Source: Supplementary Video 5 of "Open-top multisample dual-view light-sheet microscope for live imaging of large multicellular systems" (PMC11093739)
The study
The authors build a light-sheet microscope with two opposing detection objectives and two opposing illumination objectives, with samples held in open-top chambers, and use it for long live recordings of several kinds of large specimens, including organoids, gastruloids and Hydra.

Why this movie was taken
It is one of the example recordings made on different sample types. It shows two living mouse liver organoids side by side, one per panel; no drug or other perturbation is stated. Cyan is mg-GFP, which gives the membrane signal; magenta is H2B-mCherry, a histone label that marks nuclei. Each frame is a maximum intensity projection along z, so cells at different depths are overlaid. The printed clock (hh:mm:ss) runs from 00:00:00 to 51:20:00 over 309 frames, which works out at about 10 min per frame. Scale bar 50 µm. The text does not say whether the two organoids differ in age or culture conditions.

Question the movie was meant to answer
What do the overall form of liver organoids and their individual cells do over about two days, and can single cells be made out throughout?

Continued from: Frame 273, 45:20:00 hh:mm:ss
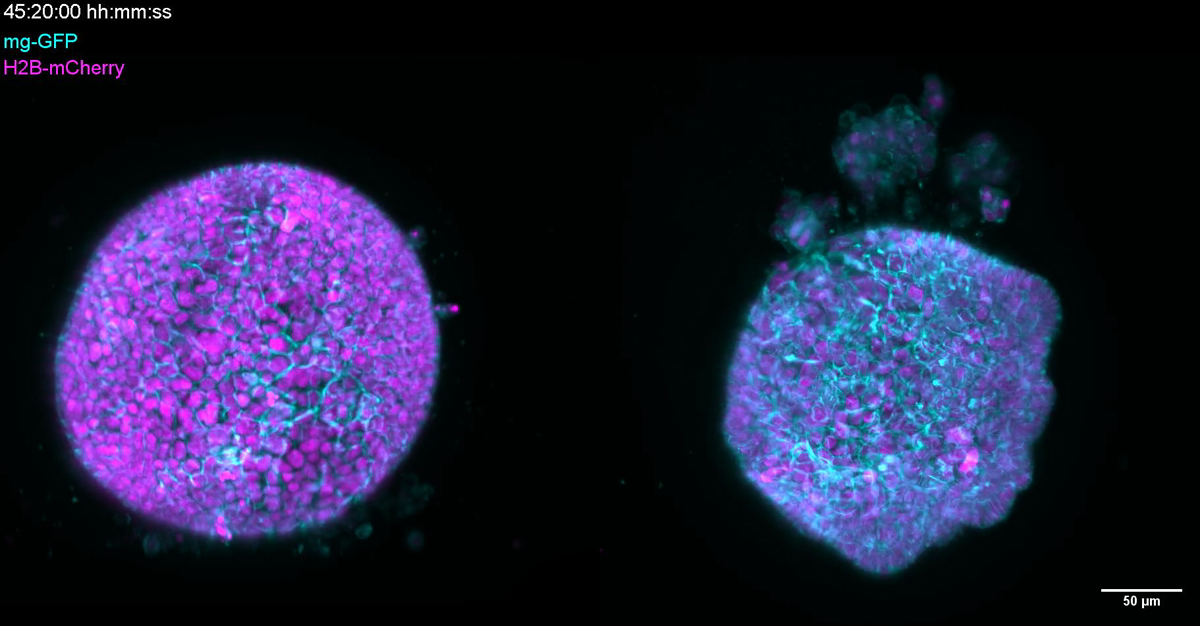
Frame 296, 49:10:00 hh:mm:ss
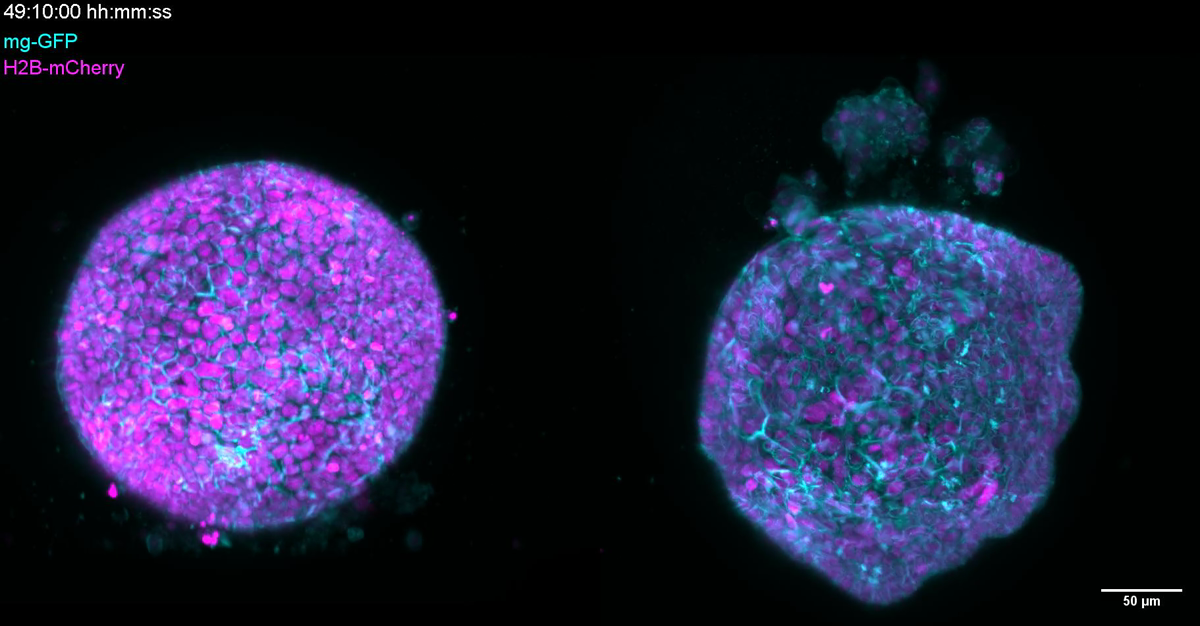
A cell in the second organoid probably dies while the surrounding epithelium keeps refilling. On the upper near face, a bright nucleus at 46:00 becomes compact beside a rounded, membrane-bright body by 46:40, then breaks into lobes by 47:20. The lobed chromatin persists to 49:10, which fits apoptosis better than division; neighbours may be extruding the cell, but the projection hides its depth.

The wall fills and leaks around it. Width rises from about 204 to 231 µm, drops to 214 at 46:20 with a fifth of the volume lost, then reaches 255 by 48:00 as the thin upper shoulder again bulges with broad nuclei. Two steps at 48:10 and 48:20 take it to 216 µm, nearly 40% of its volume if depth follows. After the first step the shoulder is still distended while the rest has narrowed, the same order as at 40:10. It recovers to 238. The leaks cannot be tied to the dying cell.

The first organoid holds near 241 µm, inflow and loss still balanced. Compact chromatin bodies now sit outside its base, one lobed, so it probably sheds dying cells without losing its shape.

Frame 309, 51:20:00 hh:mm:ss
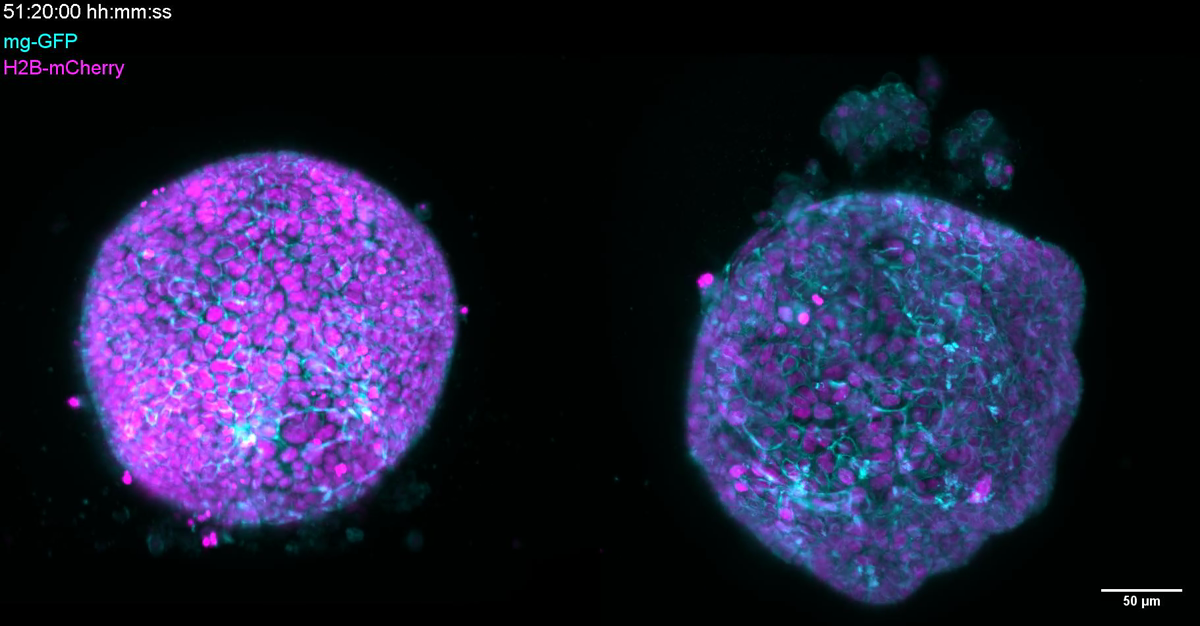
The second organoid ends the recording still pumping and resealing. At 49:20 its width falls in ten minutes from about 238 to 180 µm, more than half its volume if depth follows, and it then swells steadily to 246 µm by 51:20. Top and base each retract about 30 µm, so recoil does not always centre on the thin upper shoulder. Near-face membranes crowd into bright polygons, then spread again. The side scallops remain, favouring lasting stiffness differences.

Its lobed chromatin stays compact beside a second dense body, supporting cell death; both ride with the wall. Another bright body appears abruptly outside the upper flank at 50:30, probably an expelled dying cell.

The first organoid narrows from about 244 to 234 µm between 49:50 and 50:20 while growing slightly taller, so its estimated volume falls only about 3%, leaving a chromatin body beyond one flank. This looks more like a local change of shape than a leak. Broad, sparse nuclei beside its membrane-bright knot suggest uneven stretch. Prominent cells remain distinguishable to the end, though overlapping depths prevent complete tracking.

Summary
Both organoids behave as hollow epithelial cysts: inferred ion pumping draws water into the lumen, the wall stretches over hours, and fluid is then lost in abrupt steps of ten minutes or less, letting the wall recoil. The first begins inflated and collapses sharply at 00:10, 04:00, 09:00, 12:50, 20:40 and 31:50, with smaller leaks at 01:20, 04:50 and 05:40–06:10. Its peaks grow from about 190 to 297 µm wide. Landmark nuclei survive these collapses as neighbours crowd and rim cells become columnar, so cells mainly change shape. Its filling slows progressively after about 20:40, is very weak after 31:50, and stops near 242 µm by 43:00.

The second starts as a collapsed, folded cyst, unfolds after 04:50, and cycles to the end, up to about 280 µm wide at 25:00. Its outer clusters never inflate with it, so they probably lie outside its lumen. Cells divide in both cysts and a few probably die, without halting refilling. Brief openings that reseal best explain the cycles, but no breach, ion flow or pressure was seen directly. A companion 3D rendering of a liver organoid from the same study shows a single-layered wall around an empty cavity, and similar fill-and-collapse cycles, not synchronised between organoids, are known from pancreas-derived organoids (PMC7903752).

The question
The movie answers the question partly. It is clear about overall form: both cysts repeatedly swell and shrink on separate schedules (03:50–04:00, 08:50–09:00, 37:00–37:10), and the second converts from a folded mass to an open cyst (00:00 to 08:50). Cells flatten and recrowd as their wall stretches and recoils. Single cells are distinguishable on near faces throughout, including the bright nuclear pair followed from 04:00 to 12:40, anaphases at 20:10, 28:10 and, in three neighbouring cells, 35:40, 36:00 and 36:30, and probable apoptosis at 47:20–49:10. Tracking every cell is not shown: depths overlap in projection, and ten-minute intervals miss the collapse itself. Volume estimates assume depth follows width and height.

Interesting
First, the two cysts' filling diverges. If depth follows, the second gains about 2–3 million µm³ per hour in most refills from 09:00 to the end. The first gains about 1.2–1.7 million before 20:30, then 0.9, 0.6 and 0.3 as it nears 297 µm, and only 0.2–0.3 after 31:50 although its wall is relaxed. Back-pressure could explain the earlier slowing but hardly the later. Meanwhile the first's total H2B signal rises by nearly half after 31:50 while its membrane signal stays flat and the second's H2B changes little, so its epithelium may be changing state or adding chromatin; the reporter cannot tell which. Forskolin, which swells human gallbladder organoids (PMC9171199), a CFTR inhibitor, luminal dextran leakage and pressure measurements could separate weak pumping from seepage.

Second, the second organoid's wall yields unevenly: its upper shoulder thins and balloons (36:00–37:00, 40:00, 45:00) while its lower flank stays scalloped. At 40:10 and 48:10 the shoulder stays swollen after the rest has drawn in, as if a stiffer wall squeezed fluid into a compliant patch. Gel confinement or contact with the clusters could contribute. Myosin and E-cadherin reporters, local laser ablation and softer gel would test this.

Third, leaks follow no fixed size: the first leaks from about 165 µm yet later holds near 297 for an hour, and the second leaks near 265, tolerates 280, then leaks near 260 again. Junctions may weaken and strengthen with stretch history, or added cells may share strain. I am confident of the variability, less of its explanation. Faster ZO-1 imaging with controlled luminal inflation, with and without blocked division, would test both.

